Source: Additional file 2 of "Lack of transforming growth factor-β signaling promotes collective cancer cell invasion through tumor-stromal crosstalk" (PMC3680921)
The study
The authors graft mouse mammary carcinoma cells, with or without the type II TGF-β receptor (TβRII), together with mouse mammary fibroblasts onto the chorioallantoic membrane (CAM) of living chicken embryos kept outside the shell. They test how TGF-β signaling in the carcinoma cells affects their behavior next to fibroblasts.

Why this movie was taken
It is the control case. The carcinoma cells are MMTV-PyVmT; TβRII fl/fl, so they keep the receptor and can respond to TGF-β. They express enhanced GFP. Partial TβRII knockout fibroblasts were grafted with them (fibroblasts at a 2.5:1 ratio), but only the carcinoma cell channel is shown, in grayscale. Cells were grafted on day 10 of incubation and imaging began on day 12, on an upright fluorescence microscope. Single panel; one frame every 15 min, printed clock 0.00 to 7.25 hr. The first-frame label reads "flox 3 +#2SKOF (Egg 18 4-26-09)". No scale bar is given.

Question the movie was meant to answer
Do carcinoma cells that can respond to TGF-β move beyond the tumor edge when fibroblasts are present, and if so, how are they arranged?

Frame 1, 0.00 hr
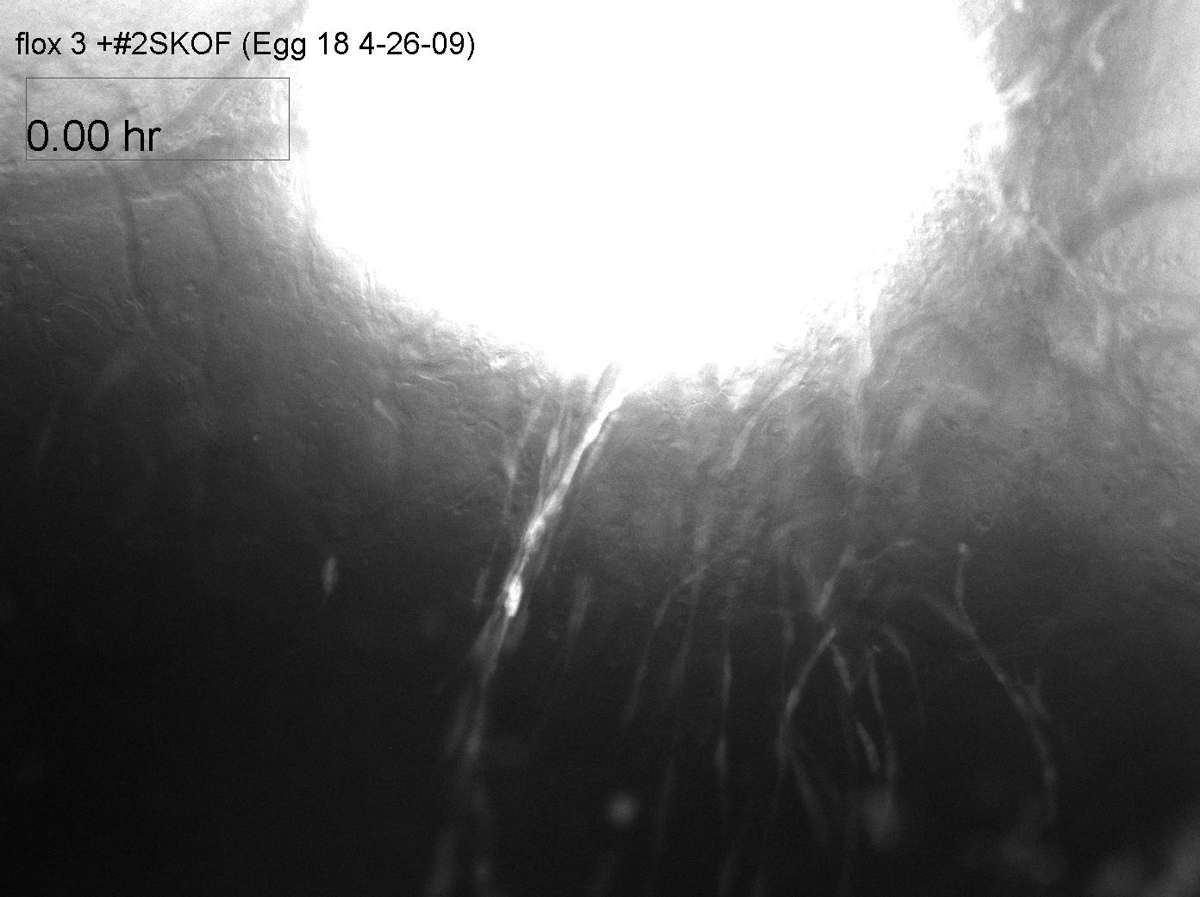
The graft is a small mammary tumor living on the CAM, a thin, vascular membrane whose collagen-rich stroma supports it. PyVmT drives the carcinoma cells' growth, and because they keep TβRII they can bind TGF-β and signal through Smads and other pathways; in other epithelial cancers this can loosen cell-cell adhesion and promote motility. The co-grafted fibroblasts, unseen here, could supply ligands, remodel matrix or lead the way, as fibroblasts do in other invasion models. The movie asks whether receptor-competent cells leave the tumor in this company, and whether they travel singly or together.

Two days after grafting, cells already lie well outside the mass. The densely packed EGFP-expressing tumor saturates the camera, and its scattered glow hides detail at the margin. From it, elongated carcinoma cells extend outward in narrow strands. The strongest is a cord rooted at the edge, apparently several cells aligned end to end, with a bright cell body along it; thinner, sometimes branching strands fan out nearby, and a few cells look isolated. This arrangement suggests streaming along shared tracks, perhaps matrix fibers, vessels or fibroblast-made paths. A single frame cannot show whether the cells are still moving, or in which direction.

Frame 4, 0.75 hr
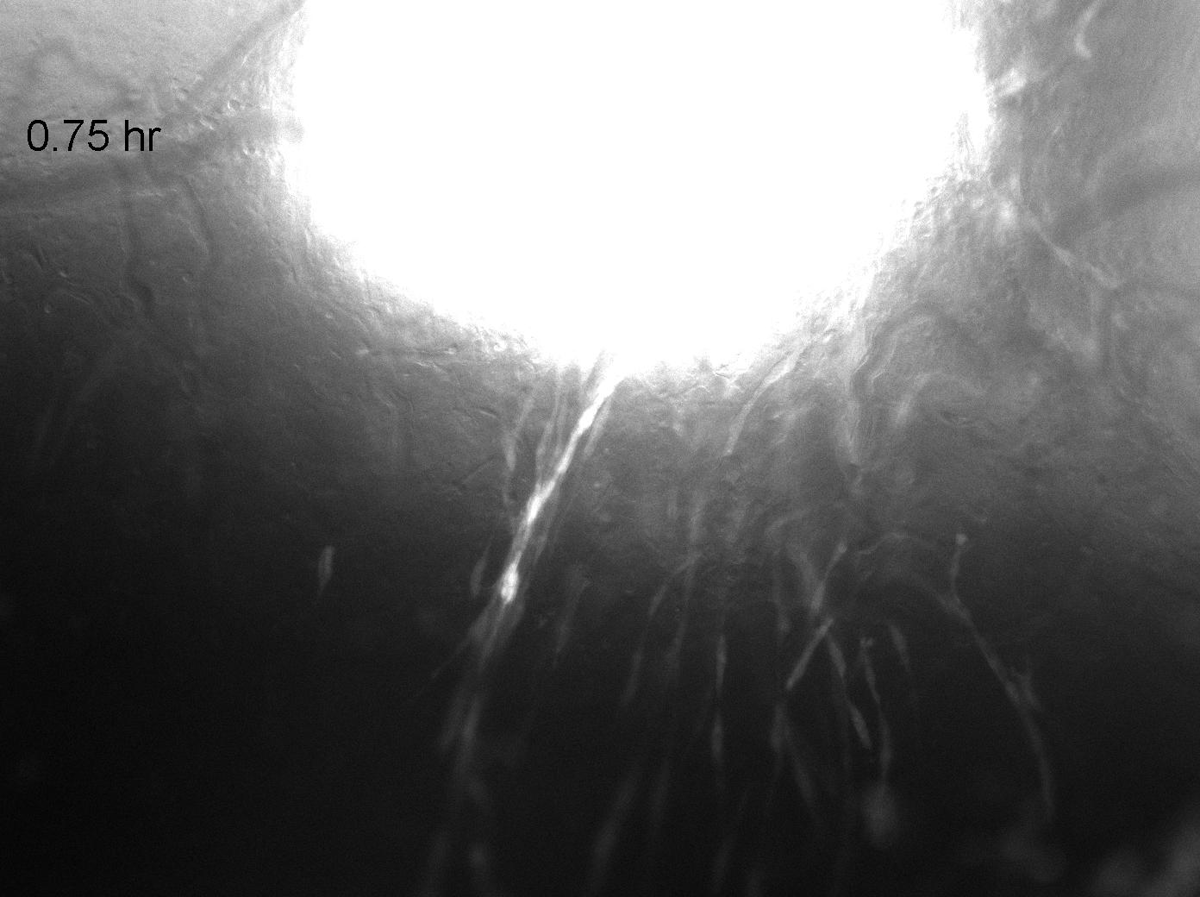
A carcinoma cell beyond the tumor edge, between the cord and the branching strands, has probably just divided. Its rounded body at 0.00 hr stretches into an ellipse by 0.25 hr and a long streak by 0.50 hr; by 0.75 hr two bodies lie along the same axis, the outer one moving away from the tumor. Rounding followed by separation and respreading is what mitosis would produce, and a single cell spreading along a track does not explain the second body. Both bodies lie parallel to neighbouring strands, so the pair is probably lengthening a file of cells. The cell is slightly out of focus and no nuclear marker confirms the division.

Elsewhere the invasive pattern holds, with little clear net advance over these 45 minutes. The cord stays anchored at the tumor edge, and its bright body, the isolated spindle cell beside it and the strand network all shift together, as do CAM landmarks on both sides. That shared displacement is movement of the living CAM or the embryo beneath it, not migration. Neighbours that keep their order may touch one another or share a track, though neither junctions nor matrix can be seen. Whether TGF-β signaling drives this cannot be judged from this control alone.

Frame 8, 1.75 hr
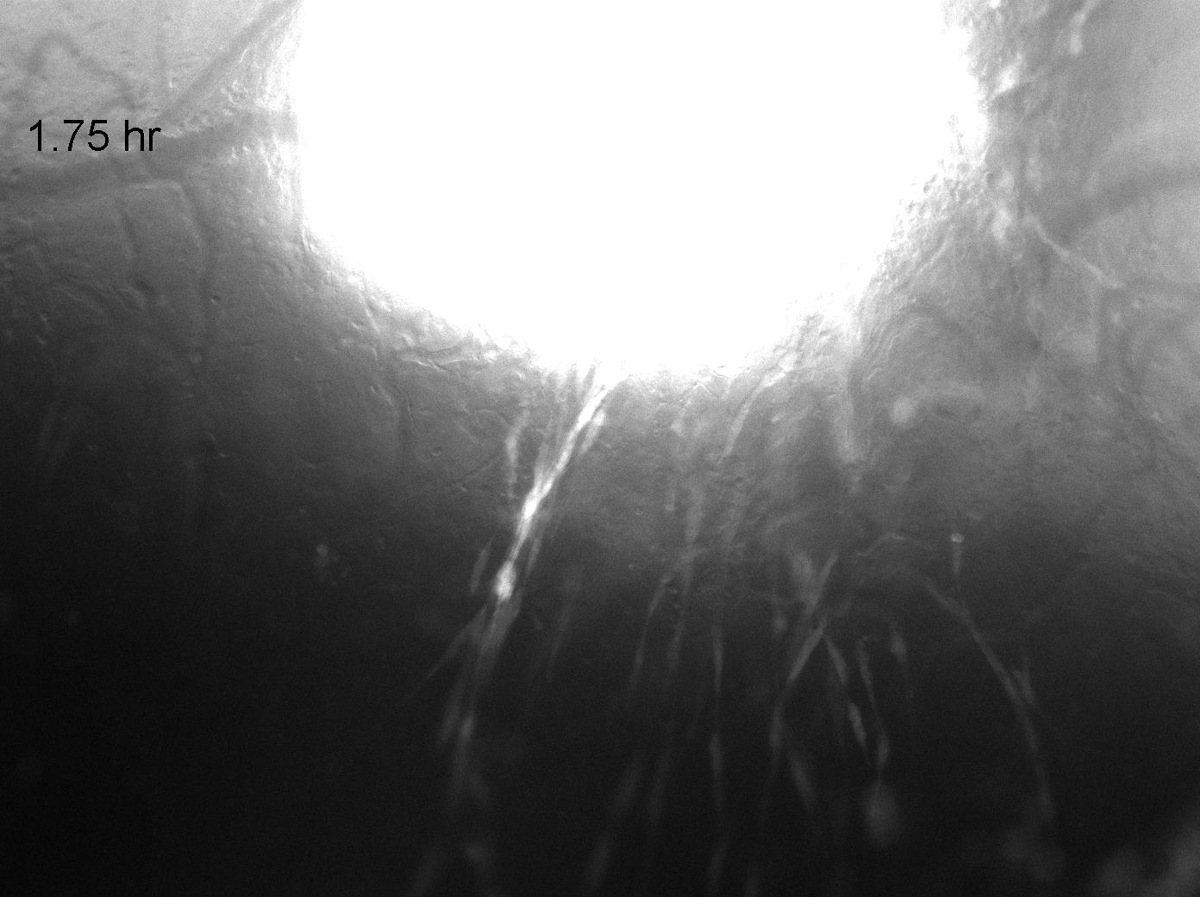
The isolated carcinoma cell to the side of the cord is breaking apart, most likely by apoptosis. It keeps a smooth spindle body with a lengthening tail to 1.00 hr, turns knobbly at 1.25 hr, splits into clusters of small bright beads by 1.50 hr, and is mostly lost by 1.75 hr. The fragments stay sharp, so loss of focus does not explain them; dying cells elsewhere disassemble into such membrane-bound bodies (PMC4490561). Without a caspase or membrane-integrity marker, another form of lytic or blebbing death remains possible.

In the branching strands, a spindle-shaped carcinoma cell rounds up at 1.25 hr, becomes an elongated, two-lobed body at 1.50 hr and stretches along the strand again by 1.75 hr. That order fits a division aligned with the strand, although two separate daughters are not resolved and contraction with respreading could look similar.

The strand network persists around these changes. The main cord remains rooted at the edge and its leading bright body makes no clear outward advance. Farther back another bright body becomes more distinct, perhaps because a cell contracts or changes depth. The strands outlast the lone cell, but one death cannot show that contact with neighbours or a shared track sustains invading cells.

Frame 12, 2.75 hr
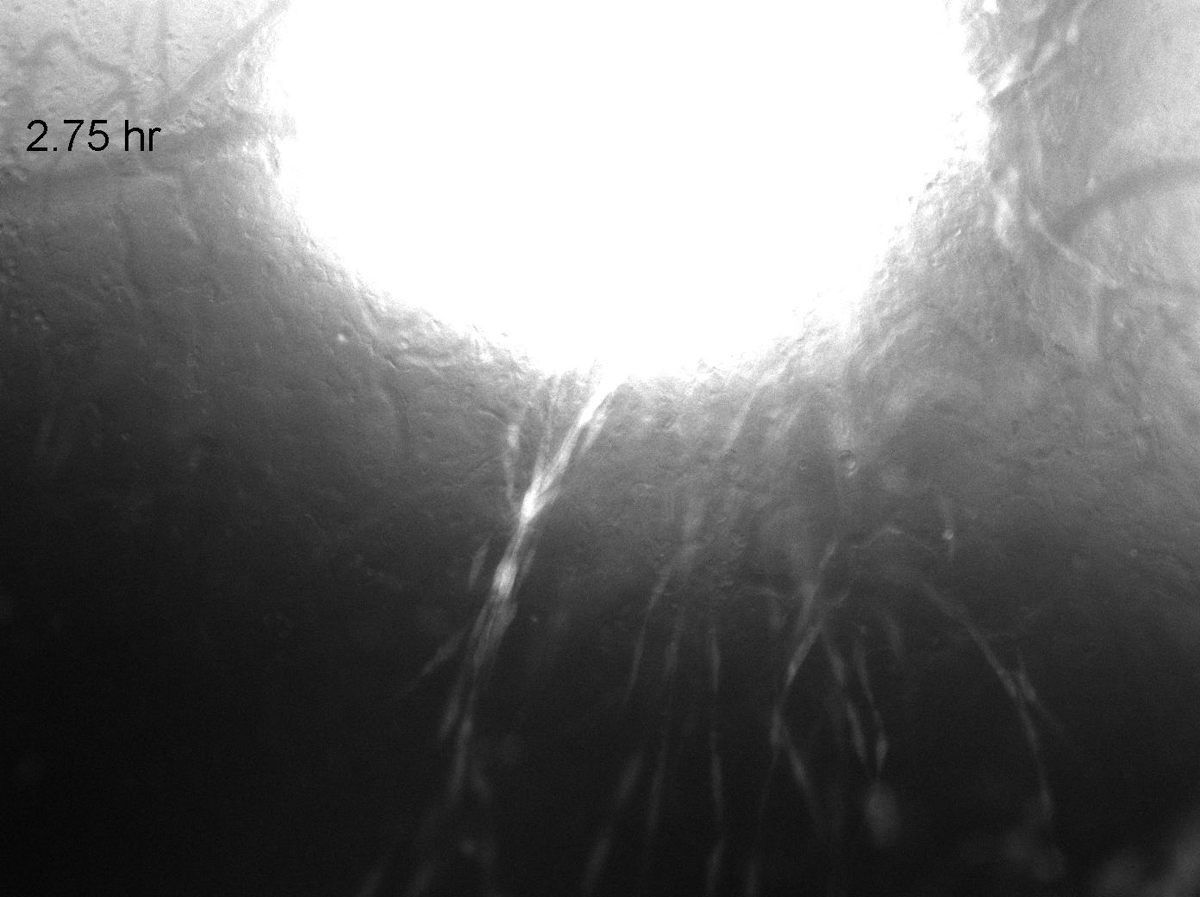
Some carcinoma cells are now migrating outward, although the strands keep their paths. Along the cord's flank a slender cell that began as a thin process emerges from the strand: its thick body slides out along that process during this hour, by roughly a body length, leaving only a fine link to the cord. This probably reflects protrusion along a track followed by forward transport of the cell body. In mouse mammary tumors, single cells also tend to detach from strands rather than from the main mass (PMC6176993). In a straight strand between the cord and the branches, the outer cell moves about half a body length outward while the cell behind it stays put, so membrane drift cannot explain the step.

The cord's leading bright body holds its position but is dimmer and more drawn out by 2.75 hr, probably because the cell flattened and lengthened along its neighbours; a focus change could contribute. The recently rounded branch cell becomes a longer, fainter streak with a constriction at 2.00 to 2.25 hr, which still favors division without proving it.

The lone cell beside the cord shrinks to a few sharp specks and is gone by 2.75 hr. This completes its fragmentation and supports death over loss of focus.

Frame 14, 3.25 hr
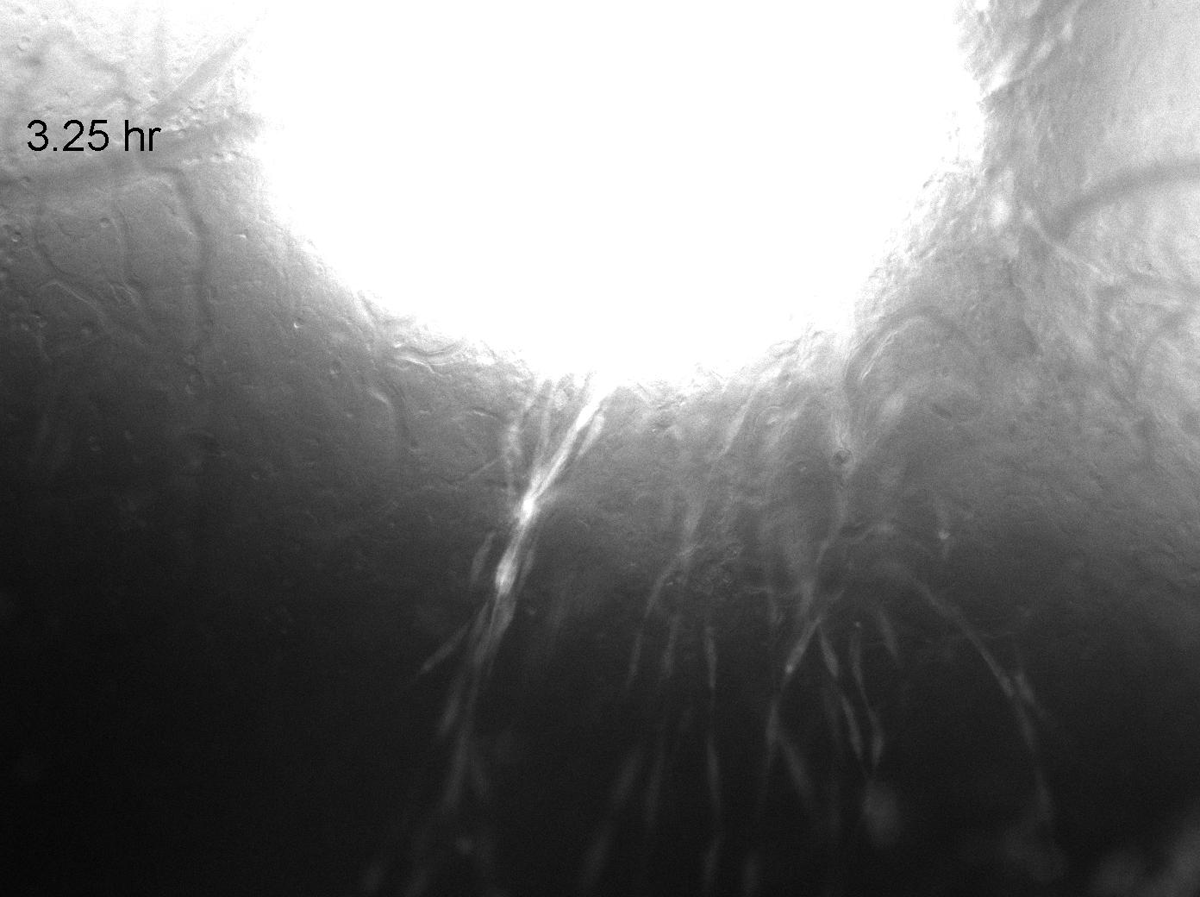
Cells inside the cord no longer all keep the same spacing. The bright bodies near its root hold their positions over this half hour, but beyond them a fainter cell in one of two parallel files lengthens and slides outward while its partner alongside stays nearly still. Cells in the cord can therefore move past one another, which suggests movement along a shared track more than a rigidly joined group. The moving cell also dims, so depth changes as it goes and the distance is approximate.

The slender cell angled off the cord's side is still present at 3.25 hr, with a slightly shorter outer tip and little net progress over these two frames. That tip may be retracting, but the change is small enough for depth to explain it.

The branching strands shift slightly with marks on the nearby CAM, while the cord barely moves, so the living membrane is probably deforming locally rather than those cells migrating together. Vessels near the tumor edge become clearer as the focal plane changes, which is not evidence of new vessel growth, and their proximity does not show that the strands follow them.

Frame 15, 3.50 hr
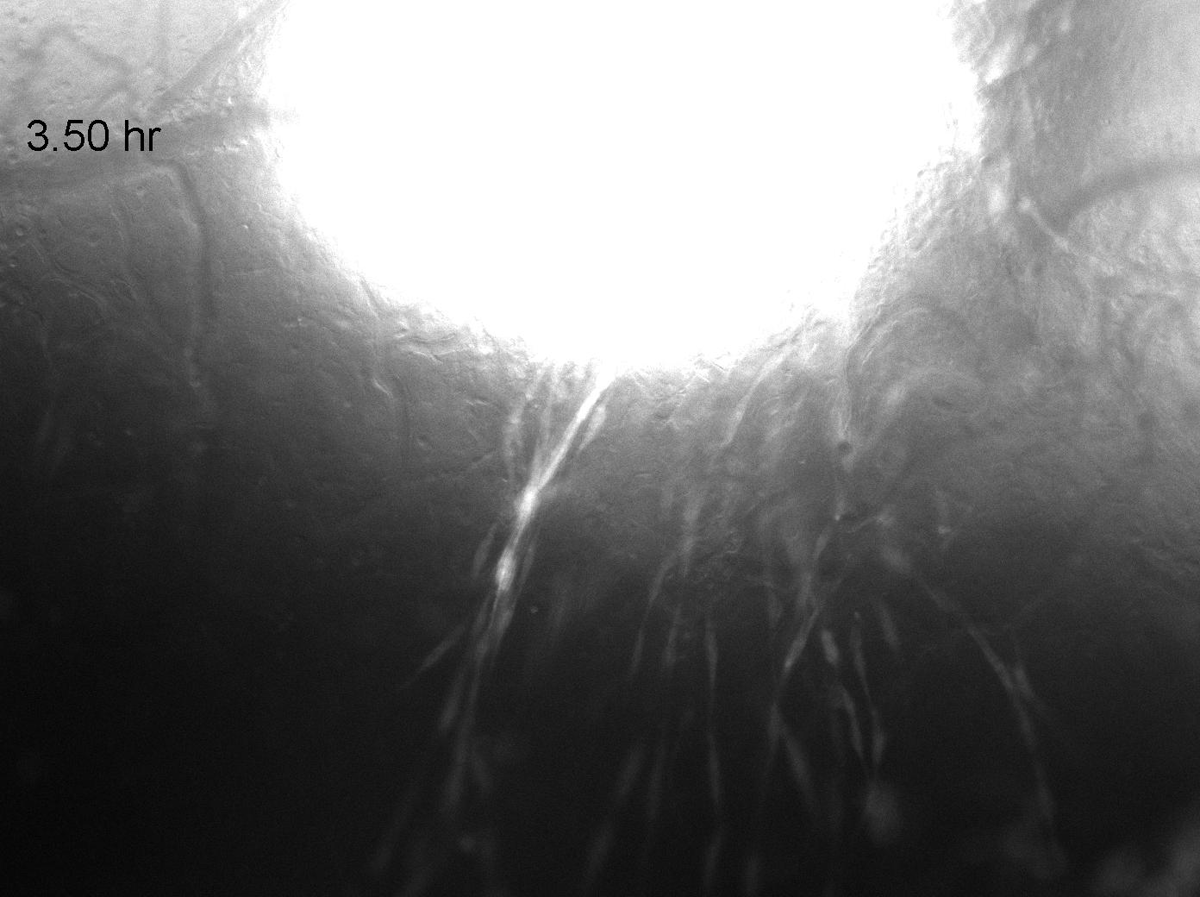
A carcinoma cell in the branching strands contracts sharply within 15 minutes. Just below the junction where two branches meet, a tapered cell becomes a short, bright, blunt-ended rod at 3.50 hr and loses its thin link toward the junction, while its neighbours keep their places and shapes. It is probably rounding within the confines of its track, either entering division or contracting after partly releasing its adhesions. The behavior of two daughters, or simple re-elongation, would separate these.

The cord stays attached to the tumor and its two bright bodies hold their positions and spacing. The saturated tumor margin draws back slightly and exposes a little more of the cord's root. Nearby CAM folds shift in the same direction and surface marks change, so the membrane probably flexed or changed depth under the graft. Reduced glare would also make the margin appear to recede, so this is not evidence that the tumor contracted or the cord grew.

The slender cell angled off the cord again shows a fine outer tip, reaching slightly farther than at 3.25 hr. This weakens my earlier suggestion of retraction: either the protrusion re-extended or it returned to focus.

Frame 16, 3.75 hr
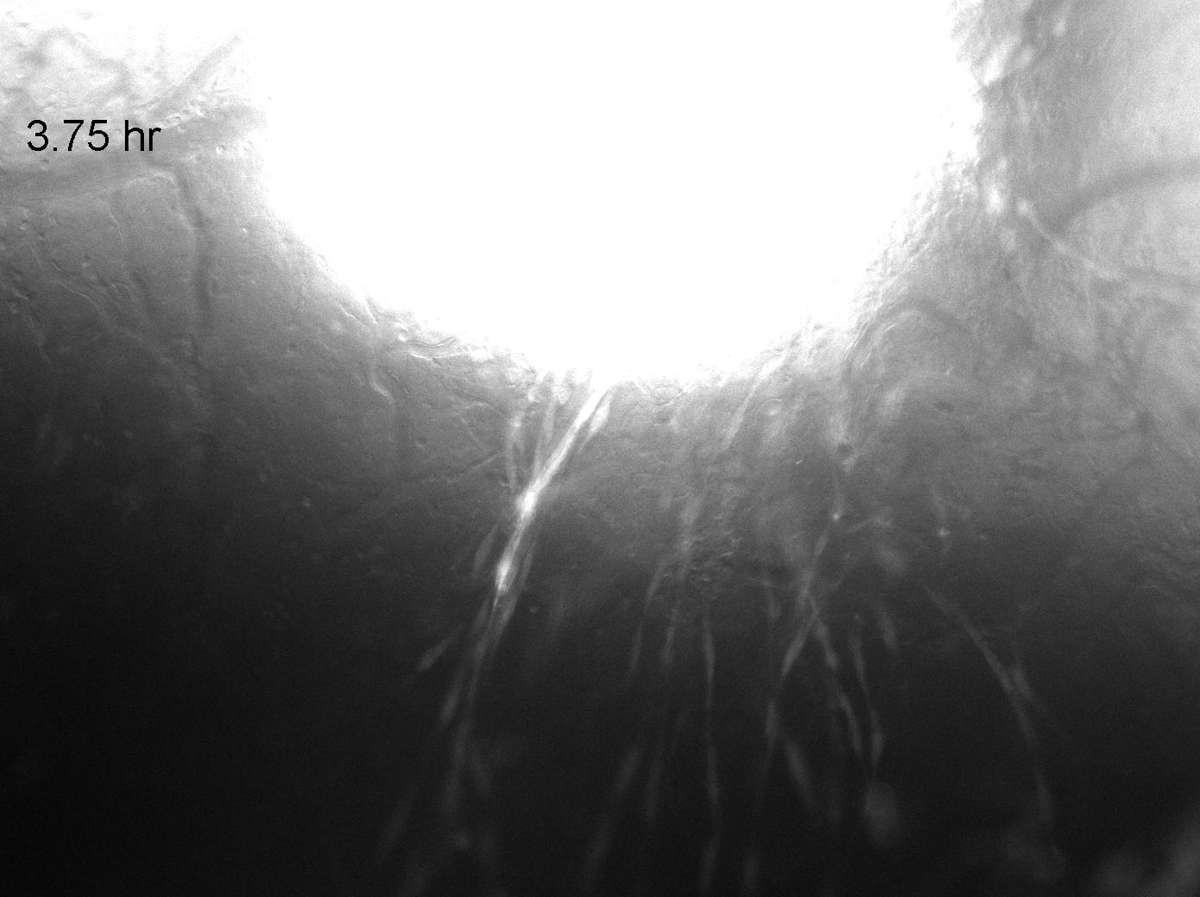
The carcinoma cell that contracted below the branch junction stretches out again within 15 minutes. It is now longer than before, with a body at each end of a thin link, and its inner part reaches back to the junction. This fits two daughters respreading along the strand, although one cell re-extending in both directions could look the same.

The slender cell angled off the cord looks more compact, its outer tip faint again. Having dimmed, reappeared and dimmed over three frames, that tip is either a protrusion repeatedly probing the matrix or a thin process drifting through focus. The cell body has pulled away from the cord, and the link behind it is thinning, so its rear is releasing even though the tip shows no steady extension.

The cord's two bright bodies keep their spacing, as expected if those cells stay adherent to each other or to a shared track. The tumor's saturated margin spreads back over the cord's root while nearby CAM vessels and surface marks change in sharpness. This reversal supports membrane flexing and altered glare rather than tumor contraction or growth.

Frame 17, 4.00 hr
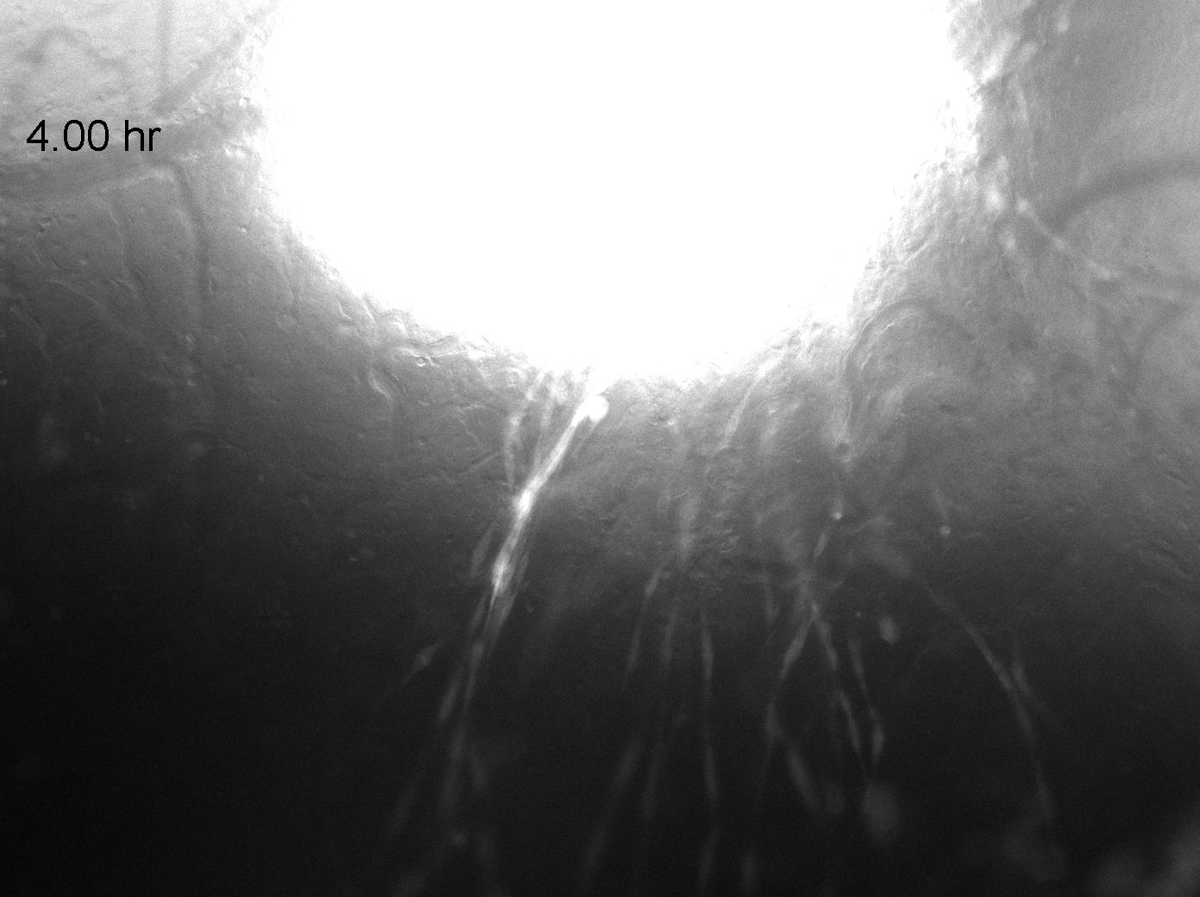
A carcinoma cell at the root of the cord abruptly rounds up, while the rest of the cord holds its arrangement. The spindle-shaped body beside the tumor edge at 3.75 hr becomes a compact, very bright knob by 4.00 hr, with the cord still running outward from it. Rounding gathers EGFP-filled cytoplasm into a thicker body, which would explain the brightness. The cell is probably entering mitosis, or contracting after partly releasing its adhesions. It could also be a cell newly squeezing out of the mass. Two daughters, or renewed elongation along the cord, would help separate these possibilities.

Among the branching strands, a faint spindle cell also becomes shorter and rounder in nearly the same place, so rounding is not confined to the tumor edge. The cord's two outer bright bodies keep their spacing, again without clear advance. Vessels beside the tumor sharpen, so depth has shifted somewhat, but refocusing alone poorly explains the root cell's change of shape.

